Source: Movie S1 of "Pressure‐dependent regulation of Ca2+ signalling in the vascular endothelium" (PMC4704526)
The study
The authors built a thin gradient-index (GRIN) optical probe that fits inside an intact, pressurised rat carotid artery, and used it to image calcium in about 200 connected endothelial cells at once. They study calcium signalling with acetylcholine (ACh), at different pressures and with drugs.

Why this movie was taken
It shows the basic recording, at 60 mmHg and 37°C, with ACh (100 µM) added to the bath outside the artery; a label marks ACh in the later frames. The endothelium is loaded with Oregon Green BAPTA-1 (grey, brighter when calcium rises); smooth muscle is not loaded. Single panel of raw fluorescence with a 5-frame rolling average and linear contrast adjustment. The field is round, about 0.5 mm across, because of the lens shape, and the optics make it dimmer towards the edge. Resolution is about 4.5 µm. Acquired at 5 Hz, 200 frames, clock from 0.0 to 39.8 s. Scale bar 100 µm.

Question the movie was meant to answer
Does calcium in the endothelial cells change when ACh is added, and if so, in which cells, when and how?

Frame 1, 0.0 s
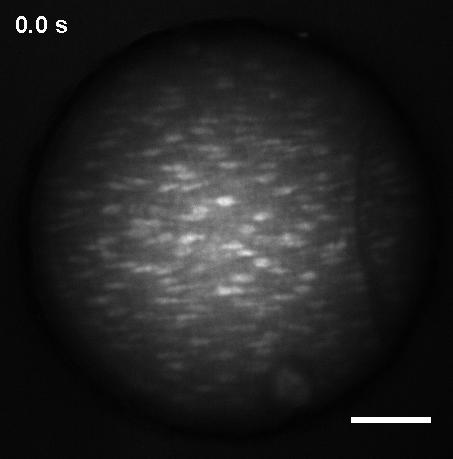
The endothelium here is a single sheet of cells lining a pressurised carotid artery, and it appears to be at rest, before ACh. Its cells lie parallel as short spindles, presumably along the vessel axis, the alignment that flow imposes on arterial endothelium. Oregon Green BAPTA-1 binds calcium tightly enough to glow at resting levels, so unstimulated cells are already visible. The brightest part of each is probably the thick nuclear region, with the thin margins merging into their neighbours.

In other work, ACh acts on endothelial M3 muscarinic receptors: Gq and phospholipase C make IP3, which opens IP3 receptors on the endoplasmic reticulum, and calcium entry then helps sustain the rise. Calcium activates nitric oxide synthase and calcium-gated potassium channels, which relax the underlying smooth muscle. Gap junctions can couple the cells. Added to the bath, ACh must cross the adventitia and muscle wall to reach these receptors, so a delay is likely.

Some cells already outshine adjacent ones, but a single frame cannot separate higher calcium from more dye or a thicker cell, and the dimmer periphery is optical. The test is therefore how each cell changes from its own baseline: whether all respond, or some first.

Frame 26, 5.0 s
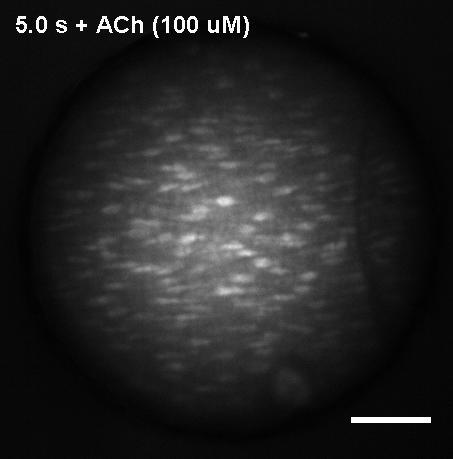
The endothelium is still at its resting calcium level. ACh is marked as present from 4.0 s, but at 5.0 s no cell has clearly risen above its own baseline. A lag of at least a second is expected if ACh is still mixing in the bath and diffusing through the adventitia and muscle. Receptors that ACh has already reached would also need time to build up IP3 to the level that opens the store channels. The frames cannot separate these two delays.

The quiet seconds before ACh provide the control. The same cells stay bright and their neighbours stay dim, with no obvious spontaneous transient or wave, so the uneven brightness is more likely due to steady differences in dye, cell thickness or resting calcium than to cells caught mid-spike. In other recordings from pressurised arteries, spontaneous cell-wide transients are rare, in about 1% of cells (PMC4836367). Small, local calcium releases could still be occurring, because the 4.5 µm resolution and one-second averaging would blunt them. The cells also hold their positions, so the wall has not visibly moved, and later brightening can be compared cell by cell.

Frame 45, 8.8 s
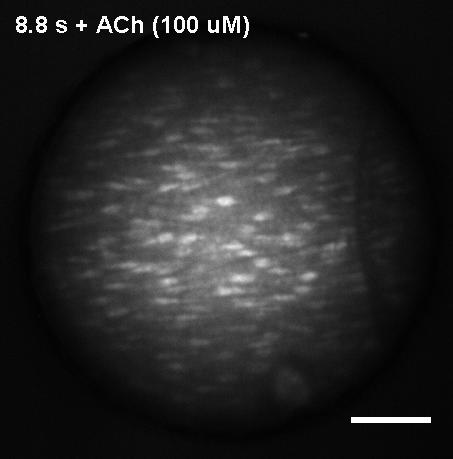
The endothelium is now recruited quickly and in a spatial order: by 8.8 s nearly half of the measured cells are more than 5% above their own baselines. The first rises appear at about 7.4 to 7.6 s, roughly 3.5 s after ACh was marked, in a few cells toward one end of the field along the cells' long axis. Cells toward the opposite end follow from about 8.0 s. Streaks aligned with the cells then extend inward from both ends, and in a band beside the centre they meet by about 8.8 s, while cells between the streaks stay quiet.

The responders are therefore grouped, not scattered. In that band the rise covers nearly 200 µm in about a second, much faster than the 43 µm/s reported for calcium waves within these endothelial cells (PMC4836367). That speed favours nearby cells crossing their release thresholds in close succession, as ACh builds up unevenly or as sensitive cells lie together, over calcium release passed from cell to cell; the movie cannot decide. Resting brightness does not predict who responds first: the cell that was brightest at rest has hardly changed. The cells keep their positions, so movement does not explain the brightening.

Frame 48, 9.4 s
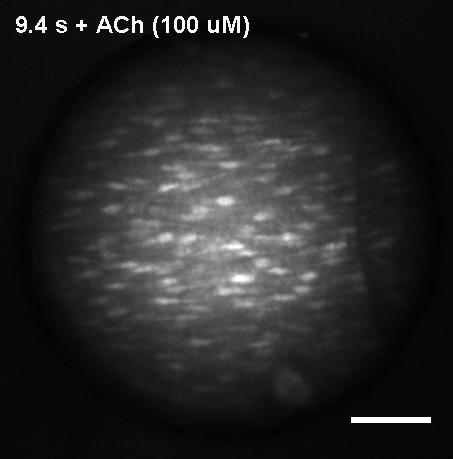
The endothelium is filling in from its early streaks, and those already responding are driving their calcium higher. In these 0.6 s the cells more than 5% above rest go from nearly half to almost four fifths, and just over half have made half of their rise. The strongest responder, a spindle close to the centre in the band where the two streaks met, goes from about 18% to 53% above its baseline and now outshines the cell that was brightest at rest, which is only about 5% up. New responders mostly extend the active streaks toward the centre and fill in beside them, while an oblique strip of cells through the centre stays close to baseline.

Within each responder, calcium has probably passed the level at which it helps IP3 receptors open further, so store release feeds itself. The smooth climb need not be the real speed: one-second averaging would turn an abrupt release into a ramp like this, and it also hides where in the cell release begins.

Cells in the same streak rise closer together in time than cells across it. Shared sensitivity, shared ACh arrival or coupling along the vessel axis could each produce that, and the timing alone does not choose between them.

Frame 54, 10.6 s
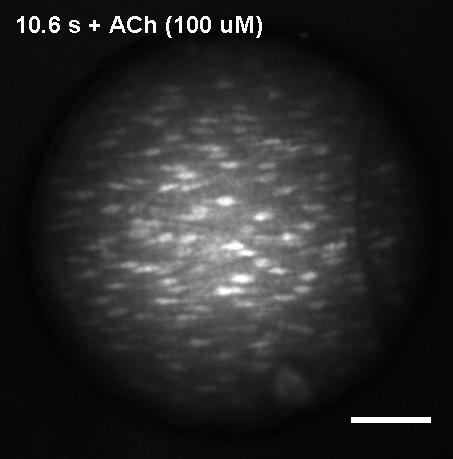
The endothelium has now recruited almost its whole field: by 10.6 s about nine in ten measured cells have made half of their rise, up from just over half at 9.4 s. The gaps between the early streaks fill in. Two spindles close to the strongest responder, one beside it and one tucked against an already bright cell, rise steeply, and the cell that was brightest at rest finally begins to climb, to about 14% above baseline. The last clearly lagging cells lie in the oblique strip through the centre, where the inward-moving recruitment arrives latest.

The strongest early responder stops climbing but does not fall. Its levelling cannot be read as a calcium limit, because its image is already at the top of the display range. Other early cells that are not clipped, such as one to the side of the centre, also level off near 40% above rest. In those, release through IP3 receptors is probably coming into balance with pumping back into the store and out of the cell. Only a few cells have dipped, by a few per cent.

Neighbours still start more than a second apart, so thresholds or delivery differ between adjacent cells even within the ordered sweep.

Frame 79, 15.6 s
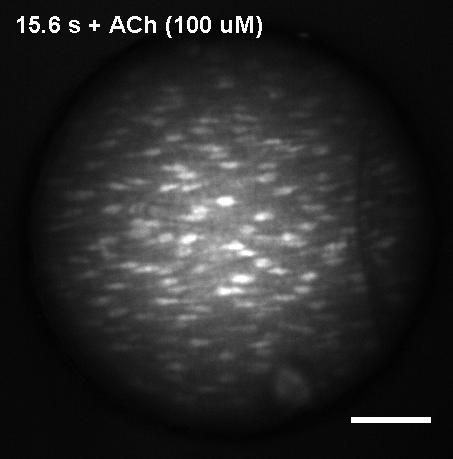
The endothelium completes its recruitment and shifts into a sustained response. The last cells to join are mostly in the oblique strip through the centre: the cell that was brightest at rest reaches its full rise of about 20% by 11.4 s, and a bright cell to the side of the centre rises between 10.6 and 12.2 s and then holds. Another, farther from the centre, climbs gradually until about 15 s. By 15.6 s practically every measured cell is above its resting level, typically by about a quarter, although the size ranges from roughly 13% to over 40%. The response is thus nearly universal at this dose, and cells differ in timing and size rather than in whether they respond.

Most early responders stay raised for the full five seconds, so calcium is not being cleared as quickly as it rose. A small group near the fast riser is an exception; its early-responding neighbour falls from about 41% to 33% above rest. Continued IP3 production with ACh still present probably keeps the stores releasing, and calcium entry may contribute. Neighbours in different phases show that each cell has its own time course, although the order of recruitment also follows position in the sheet.

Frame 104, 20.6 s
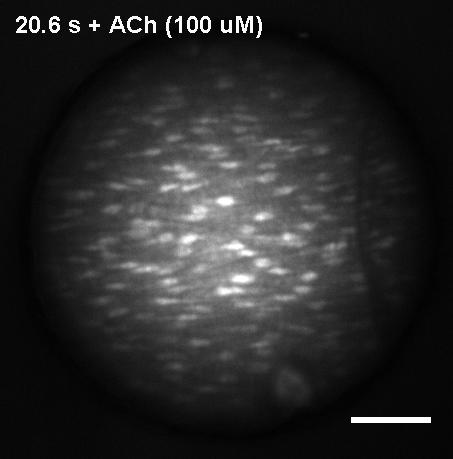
The endothelium has settled into a plateau, with calcium held above rest in nearly all cells and no clear new recruits over these five seconds. The strong responders keep almost the same brightness, while the typical cell loses 1 to 2% of its brightness. Recruitment therefore appears complete about 16 s after ACh was marked as present.

A plateau this steady means calcium supply nearly matches removal by pumps. Entry through the plasma membrane may help refill the stores, but the dye cannot distinguish entry from release, and in similar pressurised carotids the ACh rise persisted in calcium-free bath and was blocked by emptying the stores (PMC4836367). The slight fade could reflect partial receptor desensitisation, falling store content or bleaching.

A few cells waver by a few per cent, but there is no large repeated spike and no wave crosses the sheet. Averaging would blunt fast oscillations, and the brightest cells are clipped by the display, so their flatness says little. The cells shift by less than 1 µm, so the sustained signal has not brought visible wall movement. The muscle may have little tone to lose, or the movement may be too small to detect.

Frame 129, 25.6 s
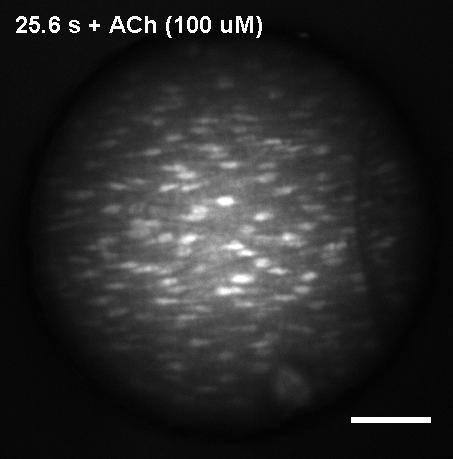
The endothelium holds its calcium plateau, but some cells now waver on top of it. Between 20.6 and 25.6 s about one cell in thirteen shows a single small rise and fall, a few per cent of its brightness over 3 to 5 s. One near the centre peaks at about 22 s and drops back by 25 s; another dips and recovers to peak at about 25 s. They peak at different times, so they are probably weak calcium oscillations of individual cells, not a change in lighting or movement. No such waver of clear size was found before ACh, and no wave crosses the sheet. In other recordings from pressurised rat carotids, most cells oscillate on a sustained rise at this bath dose (PMC5345132), so these may be the visible part of a commoner behaviour blunted by averaging.

The strong responders keep nearly the same brightness and rank, and the typical cell fades by 1 to 2%. Calcium supply and removal therefore stay closely matched on average, with brief departures in single cells, perhaps from cycles of IP3 receptor opening and closing. The cells still hold their positions, so no relaxation of the wall is visible.

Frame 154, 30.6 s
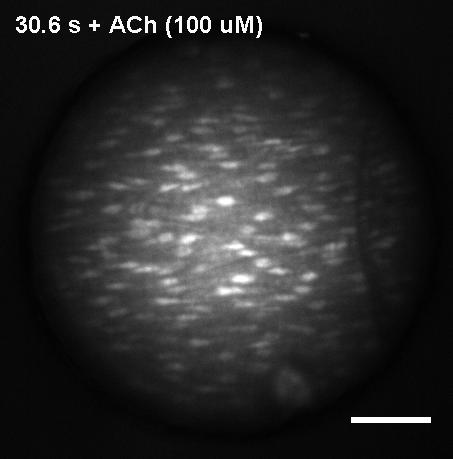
The endothelium did not visibly change state: its cells still hold calcium above rest at 30.6 s, about 26 s after ACh was marked as present. The strong responders keep their relative brightness and the typical fade is about 1%. No late recruit or travelling wave is evident, but a handful of cells again waver by a few per cent, several peaking near 28 to 30 s. The oscillation is weak and local, with most of the sheet steady.

The cells began responding at different times, yet they show no matching sequence of endings. Their onsets were therefore probably set by how soon each crossed its release threshold, whereas the plateau depends on a drive they all still share, namely ACh that remains in the bath. A plateau this long also makes a single emptying of the stores an unlikely explanation; calcium taken back up and released again, with some entry, could sustain it, and only removing external calcium here would show how much entry contributes. In other arteries, sustained calcium like this keeps nitric oxide production going; that output is not visible here.

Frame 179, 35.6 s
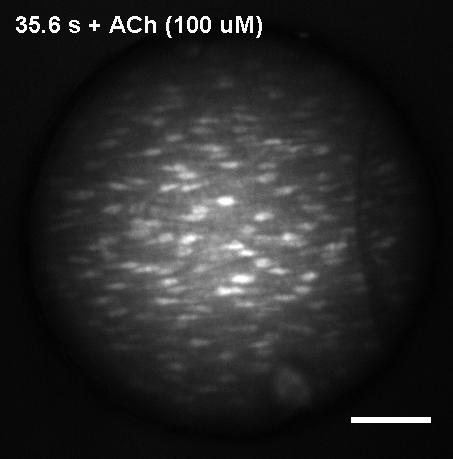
The endothelium stays on its calcium plateau through 35.6 s, about 31 s after ACh was marked as present. The strong responders keep their brightness and rank, and the typical cell fades by 1 to 2%. A few cells still waver, and some of them had wavered before: one near the centre peaks again at about 31 s after its peak at 22 s, so weak repetition does occur. The sheet does not visibly move.

The plateau with small ripples is unlikely to mean that the receptors are full. The bath holds 100 µM, but in similar arteries the concentration reaching the lumen was estimated at only about 100 nM (PMC4836367), because ACh has to cross the wall. In that preparation low bath doses gave brief rises, and higher ones gave sustained rises with repeated oscillations in most cells (PMC5345132). The ripples here are smaller and rarer, perhaps because of the averaging and widefield blur.

The remaining cell-to-cell differences may reflect receptor number, store release, calcium removal or local ACh, as well as dye content and cell thickness, so brightness alone does not rank the cells by calcium.

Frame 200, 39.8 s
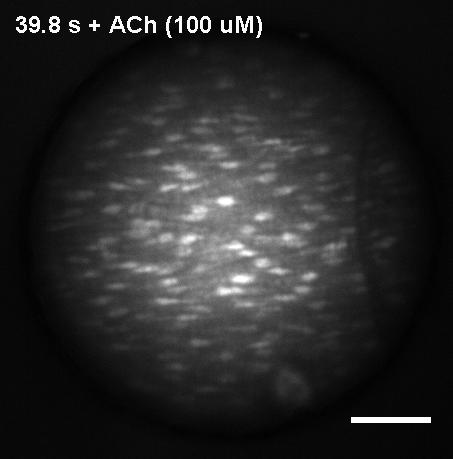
The endothelium ends the recording still on its calcium plateau, about 35 s after ACh was marked as present. Between 35.6 and 39.8 s there is no new recruit or wave and hardly any wavering. Over 90% of measured cells remain more than 5% above rest. Since 15.6 s the typical rise has shrunk from about 24% to 17%. Bleaching can explain only part of that: the cells that rose last have faded more than those that rose first, and bleaching alone should take the same share from each. Full recovery is not seen, probably because ACh remains in the bath.

Across the movie, ACh raises calcium in practically every cell. The rise starts after a lag of about 3.5 s, runs inward along the cell axis from both ends of the field, and reaches the central strip last, within about 4 s. Cells differ in when they start and how far they brighten, then share a sustained phase. The fast sweep fits grouped sensitivities or uneven ACh arrival better than a wave passed from cell to cell, but coupling cannot be excluded. Nor can the movie separate store release from entry, or show whether the muscle relaxed: the artery's diameter is not measured here.

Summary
The carotid endothelium is a sheet of aligned cells that can turn ACh into vasodilator signals. In other work, ACh acts on M3 receptors, IP3 releases stored calcium, entry can help sustain the rise, and calcium then activates nitric oxide synthase and potassium channels.

Here the cells showed no obvious spontaneous spikes or waves before ACh, which was marked as present from 4.0 s. The first cells rose at about 7.4 to 7.6 s. The lag probably combines mixing, diffusion through the wall and IP3 build-up. Recruitment was ordered: it began toward one end of the field along the cell axis, then the other, and ran inward as streaks that met near the centre by about 8.8 s. By 9.4 s just over half of the cells had made half their rise and by 10.6 s about nine in ten; a central strip, including the cell brightest at rest, came last, at about 10 to 12 s. By 15.6 s practically every measured cell was raised, typically by a quarter. The sheet then held a slowly fading plateau to 39.8 s, with small, unsynchronised ripples in a minority of cells. The sweep covered nearly 200 µm in about a second, too fast for an ordinary cell-to-cell calcium wave, so staggered thresholds among grouped cells, or uneven ACh arrival, are the more likely explanation.

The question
Yes, endothelial calcium rises after ACh, in nearly all the cells that can be measured. Compare 0.0 s with 15.6 s for the extent, and 8.8 s with 10.6 s for the order. When it occurs is clear: first rises about 3.5 s after the label, most cells within the next 3 s, the last by roughly 13 to 15 s, then a sustained phase (30.6 and 39.8 s). How large the rise is remains less certain, because dye content is unequal, out-of-focus light from active neighbours adds to each cell, and the brightest cells are clipped by the display. The movie does not show the mechanism, and with no vehicle control, an effect of the addition itself is not excluded.

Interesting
1. Recruitment runs inward from both ends of the cell axis and the central strip responds last. ACh may arrive unevenly, or cells of similar sensitivity may lie together; clusters of sensitive cells rich in M3 receptors are known in this endothelium (PMC4836367). Confidence: high for the order, low for the cause. Test: repeat ACh, then move the probe and see whether the pattern stays with the cells; uncage IP3 uniformly; stain receptors in the same cells.

2. The cells that rose last fade more during the plateau: between 15.6 and 39.8 s, central cells that started after 10 s lose about 8% of their brightness and early ones about 6%. Late cells may have a weaker sustained drive. Confidence: moderate for the difference, low for the cause, since clipping removed the brightest cells from the comparison. Test: a ratiometric dye, and removing external calcium during the plateau.

3. Some cells waver by a few per cent during the plateau, at different times, and a few repeat. Such ripples were essentially absent before ACh. Larger and commoner oscillations are reported at this bath dose in other arteries (PMC5345132). Confidence: moderate, because they are small. Test: record without averaging, for longer, and block IP3 receptors.

